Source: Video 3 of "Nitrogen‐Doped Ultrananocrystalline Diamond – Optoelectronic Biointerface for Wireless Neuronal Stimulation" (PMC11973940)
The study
The authors grow a thin film of nitrogen-doped ultrananocrystalline diamond on silicon, which turns light pulses into current in the surrounding fluid. They test it on explanted retinas from 3-month-old RCS rats, a model of inherited retinal degeneration.

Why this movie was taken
It is one of four recordings with different light protocols. A retina lies on the device, retinal ganglion cells facing up. Green is the calcium dye OGB-1 (brighter when calcium rises); cell bodies of ganglion cells are in view. From the text this should be the lower-intensity protocol with trains of five 50 ms pulses of 595 nm light at 1.1 mW/mm², repeated 12 times, once every 5 s; the match is inferred, as the caption gives only the number. The light comes from a fibre about 350 µm to the side of the field. Single-panel confocal view, 159 × 159 µm (about 0.62 µm per pixel), captured at 7.8 Hz; no clock or scale bar, and about half the file's frames appear to be repeats.

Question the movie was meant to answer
Does calcium in the ganglion cells change during the light-pulse protocol, and if so, in which cells and when?

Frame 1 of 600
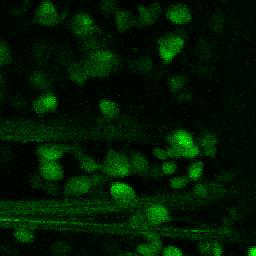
The ganglion cell layer, the retina's output stage, is in view: rounded somata roughly 8-15 µm across lie between parallel bundles of axons, which in a healthy eye carry spikes to the optic nerve. Most somata are probably ganglion cells, though displaced amacrine cells share this layer in rats. In RCS rats, a Mertk defect stops the pigment epithelium from clearing shed outer segments, so photoreceptors die, while many inner neurons survive without their normal light input.

The diamond film beneath is meant to replace that input. Light pulses should drive current through the fluid, depolarising ganglion cells directly or through surviving bipolar cells. Spiking would then open voltage-gated calcium channels, and OGB-1 in the somata would brighten, rising quickly and decaying more slowly than the spikes themselves. Any residual photoreceptor response could look similar.

For now, this frame offers only a baseline. Many somata and the axon bundles hold dye with smooth outlines, which suggests intact membranes. Some cells are much brighter than their neighbours, but OGB-1 is not ratiometric, so dye loading and depth could explain this as well as calcium. Activity can be judged only from each cell's change over time, especially changes recurring every 5 s.

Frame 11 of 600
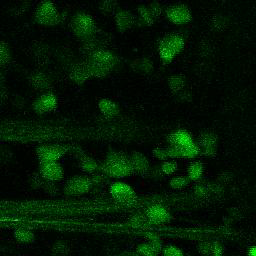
The ganglion cell layer stays at its resting calcium level over this roughly one-second stretch. No soma brightens and then decays as it would after a burst of spikes, and the brightest cells beside the axon bundles vary only as much as the grain between neighbouring frames. The axon bundles are equally steady.

This does not mean the cells are silent. In other work, ganglion cells in degenerating retinas often fire spontaneously, but one or a few spikes admit little calcium through voltage-gated channels, and the resulting small rise in OGB-1 would probably be lost in this noise. What can be excluded is a large calcium rise shared by many cells.

No light pulse can be identified here, so the quiet may simply precede the first train. It serves best as a short baseline, with the same cells holding their dye and position, against which a later rise can be judged.

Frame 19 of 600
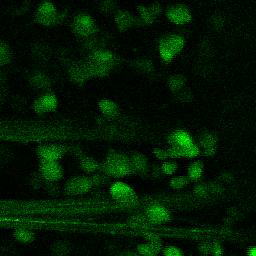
The ganglion cell layer remains at rest, with no soma showing a calcium rise that builds and decays across successive frames. The bright cell beside the lower axon bundle and the bright cluster below the upper bundle change only by grain-sized flicker, and the dimmer somata around them do the same.

This steadiness helps with the bright cells. A soma recovering from a recent burst should dim as pumps and exchangers clear its calcium, usually over a second or so in other neurons. These cells do not dim, so their brightness is probably heavier dye loading, better focus or steadily raised calcium, rather than the tail of a burst.

A burst is also unlikely to have slipped between captures, because somatic OGB-1 signals usually outlast the roughly 130 ms sampling interval. Weak or isolated spiking could still be hidden. With no pulse visible, this quiet cannot yet be called a failure to respond.

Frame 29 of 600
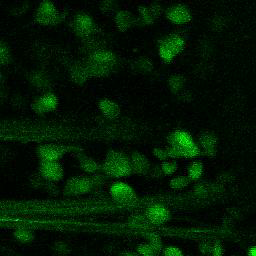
The ganglion cells remain at rest over this 1.3 s, without a shared calcium rise. The soma beside the lower axon bundle keeps its usual brightness in both its bright cap and its dimmer, axon-facing part, within the grain. One dim soma, pressed against the large soma between the two bundles, brightens by about 12% for two captures and then returns. That could be a short spontaneous burst, but it is too brief against this cell's grain to be sure.

The upper axon bundle dims by about 3% towards the end, and a strand of the lower bundle dips briefly with it. Ganglion cell axons run in the nerve fibre layer, just on the vitreal side of their somata, so a slightly deeper optical section would weaken axons while leaving the thicker somata almost unchanged. A fall in axonal calcium is possible but has no matching change in any soma.

Slow drifts of a few percent in one structure are therefore weak evidence of calcium change. Abrupt rises that recur with the trains would be stronger, and no train has begun.

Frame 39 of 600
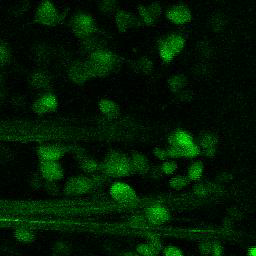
The ganglion cell layer rests for nearly all of this 1.3 s, and then, in its last capture, the first stimulus arrives. The cell-free background brightens very faintly partway through that capture, a trace of 595 nm light reaching the detector, about 5 s into the recording. The soma beside the lower axon bundle is already starting to respond: its axon-facing part, scanned slightly later than its cap, is about 10% brighter than over the preceding second, much more than stray light could add there.

Up to that moment no soma rises and decays, and this cell varies by only a few percent. The upper bundle stays slightly faint, as if the section were still a little deep.

If the rise is calcium, it has begun within tens of milliseconds of the light. That is slower than a directly driven spike, but OGB-1 reports calcium entering through voltage-gated channels and so needs spikes to accumulate. Excitation through surviving bipolar cells or residual photoreceptors would add synaptic delay. A single capture cannot separate these routes.

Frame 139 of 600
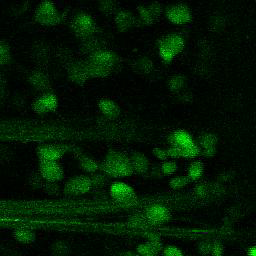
The retina now answers light. Three trains fall in this 13 s, 5 s apart, and at each one the soma beside the lower axon bundle brightens by about 16-21% within one or two captures, then fades with a time constant near 1 s. This is the fast rise and slower decay expected when a burst opens voltage-gated calcium channels, which carry depolarisation-evoked calcium in rat ganglion cell somata (PMC3885580), and extrusion then clears the load.

The dim soma pressed against the large soma between the bundles rises by about 13-23% each time, and a soma cut by the field edge also responds. The bright cluster below the upper bundle does not. The faint stray light adds less than one percent to these cells and ends with each train, so it cannot explain decays lasting seconds.

One rise is not driven. About 2 s after the first train, a dim soma among the strands of the lower bundle brightens by up to 18% for over a second, alone, and so probably fires spontaneously.

By the end the main responder has nearly recovered, though it rests about 4% above its level before stimulation.

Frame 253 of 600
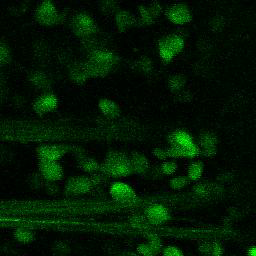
The responding cells keep following the light. Three more trains fall in this 15 s, and each makes the soma beside the lower axon bundle brighten by about 17-20% and fade over roughly 2 s, with no sign of fatigue compared with the first three. The dim soma against the large one rises by about 15-20% each time. The repeat at 5 s intervals makes coincidental spontaneous firing a poor explanation.

The response is selective. The bright cluster below the upper axon bundle stays flat through all three trains, and the lower of the paired somata nearby shows no clear change, while its upper partner brightens by only a few percent. Nearby cells therefore differ in how strongly they are driven, which could reflect threshold, cell type, synaptic input or the path of each axon.

The dim responder also brightens by roughly 10% for several captures early in this interval, when no train is running; it may fire on its own as well.

At the end the main soma is still settling from the sixth train. All somata keep their dye and outlines, with no calcium overload to suggest acute injury.

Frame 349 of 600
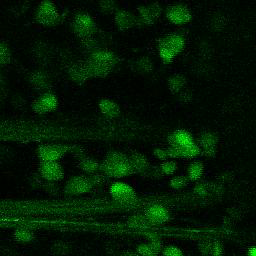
Two more trains arrive in this 12 s, and the soma beside the lower axon bundle brightens by about 19% at each before fading. Its bright cap and its dimmer, axon-facing part rise together. The axon-facing part gains more relative to its resting signal and recovers faster; dye in the cap may be closer to saturation, or that region may clear calcium more slowly. The cap still brightens clearly, so the dye there is not full.

The dim soma against the large one rises by about 21-24%, and its brightness is falling clearly only after the stray light has gone. A dim cell can therefore respond as strongly, in proportion, as a bright one: resting brightness mostly reports dye loading and focus, and does not predict who answers.

The bright cluster below the upper bundle again shows no response. Saturated dye could hide one in its brightest part, but its dimmer parts are flat too, so weak drive or a high threshold is more likely.

The cells show no obvious overall fading, so bleaching is not shrinking the signals. Weak spiking in the flat cells remains possible.

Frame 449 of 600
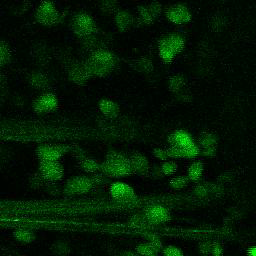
The main responder is still reliable after many repeats. Three trains fall in this 13 s, and the soma beside the lower axon bundle brightens by about 19-21% at each, as strongly as at the start. Between trains it settles about 4% above its level before stimulation, while most other cells differ by only 1-2%. This offset does not grow from train to train, so each 5 s gap is long enough to clear most of the load, perhaps leaving a slowly cleared remainder in the bright cap.

The dim soma against the large one responds again, by about 15-21%, and falls back to its own baseline.

The axons of the lower bundle show no consistent change with the trains. In a model of ganglion cell stimulation, widespread recruitment through passing axons needed currents well above threshold (PMC3532448). Activation through axons nearer the fibre, with spikes travelling backward into these somata, is therefore possible but not shown here; calcium in such thin processes may also be too small to see.

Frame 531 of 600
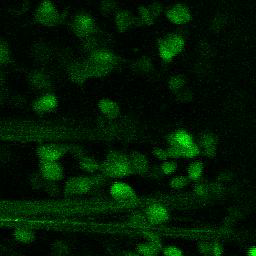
The twelfth train arrives about 2 s into this 11 s stretch, and the soma beside the lower axon bundle again brightens by about 18% and fades, with the dim soma against the large one rising alongside it. No train follows at the next 5 s mark, and no response does either. That absence ties the large, regular rises to the light more firmly than any single event.

The main soma does brighten once more, by only about 5% for less than a second, some 3.6 s after the last train began. With no light running, this is probably a small spontaneous burst.

Without further stimulation, the slight elevation seen between trains drains away over several seconds and the cell ends close to its original level. The raised level was therefore probably leftover calcium rather than a change of focus or dye, although a slow loss of excitation would look similar.

The bright cluster and most other somata stay flat. Whether they cannot fire or are simply below threshold is not settled by this stretch.

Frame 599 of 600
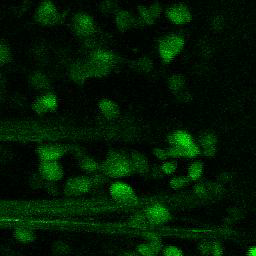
The ganglion cells are back at rest after the protocol, with no light pulse in these last 9 s. The soma beside the lower axon bundle stays flat at the level it held before the first train, so twelve bursts have left it with no lasting calcium load and no visible loss of dye or outline.

The layer is not wholly silent. The dim soma against the large one brightens by roughly 10% for about three-quarters of a second early in this stretch and then returns, while the large soma and the main responder show no matching rise. A lone event without light is probably spontaneous firing, although this cell's signal is noisy. Recordings from 3-month-old RCS retinas found network oscillations only sporadically (PMC12112346), which fits isolated bursts rather than rhythm.

This quiet ending also serves as a control within the movie: with the light off, no rises recur every 5 s. It cannot show whether the driven bursts came from the diamond's current or from photoreceptors that survive, since both would stop with the light.

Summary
Light makes a small set of somata in the ganglion cell layer take up calcium. After 5 s of rest, twelve trains arrive 5 s apart, from about 5 to 60 s of a 77 s recording. Each time, the soma beside the lower axon bundle brightens by about 16-21% and fades with a time constant near 1 s, as expected if a burst opens calcium channels and extrusion clears the load. Between trains it rests about 4% above its starting level, without further build-up, and it returns to that level within about 10 s of the last train.

A faint trace of stimulus light reaches the detector. Averaged over the trains and read line by line, it shows five pulses of about 50 ms, 100 ms apart, which supports the inferred train protocol. Its strength is about a quarter of that in companion Videos 2 and 4, so this is the dimmer train.

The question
Yes, calcium changes, in particular cells and at every train. The main soma and the dim soma pressed against the large one (about 13-24%) respond to all twelve. A soma cut by the field edge rises by about 10% on average, and a few others by 2-5%, including the upper of the paired somata. These rises outlast the stray light, which adds less than 1% to a bright cell. The bright cluster and many other cells show no consistent response. Every companion recording shows the same field, with no no-device control, so diamond-driven current cannot be separated from residual photoreceptor input. Some responders could be displaced amacrine cells.

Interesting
1. The responders differ in time course. The main soma starts to rise 25-50 ms after light onset, peaks by about 0.2 s and declines while pulses continue; its dim neighbour stays high until about 0.6 s. Adaptation, synaptic input or slower clearance could explain this. The delay is longer than a directly driven spike needs, but calcium must accumulate, so it does not prove a synaptic route. Confidence in the difference is moderate to high, in its cause low. Blocking synapses while recording spikes would test it.

2. Silence here is often not inability. In Video 4, with about four times the stray light, a small soma beside the bright cluster and a dim soma in the lower bundle, both without a driven response here, brighten by about 15% after each train, and more cells join. Weak drive is therefore the better explanation for those two; the bright cluster hardly responds even then. Confidence is high for recruitment, low for its route. Stepped intensities with and without diamond would help.

3. Some firing is probably spontaneous. That lower-bundle soma brightens alone about 2 s after the first train, and the dim neighbour probably does so in the final quiet period. Confidence is fairly high for the first, moderate for the second. A long recording in darkness would test whether such activity alters responses.

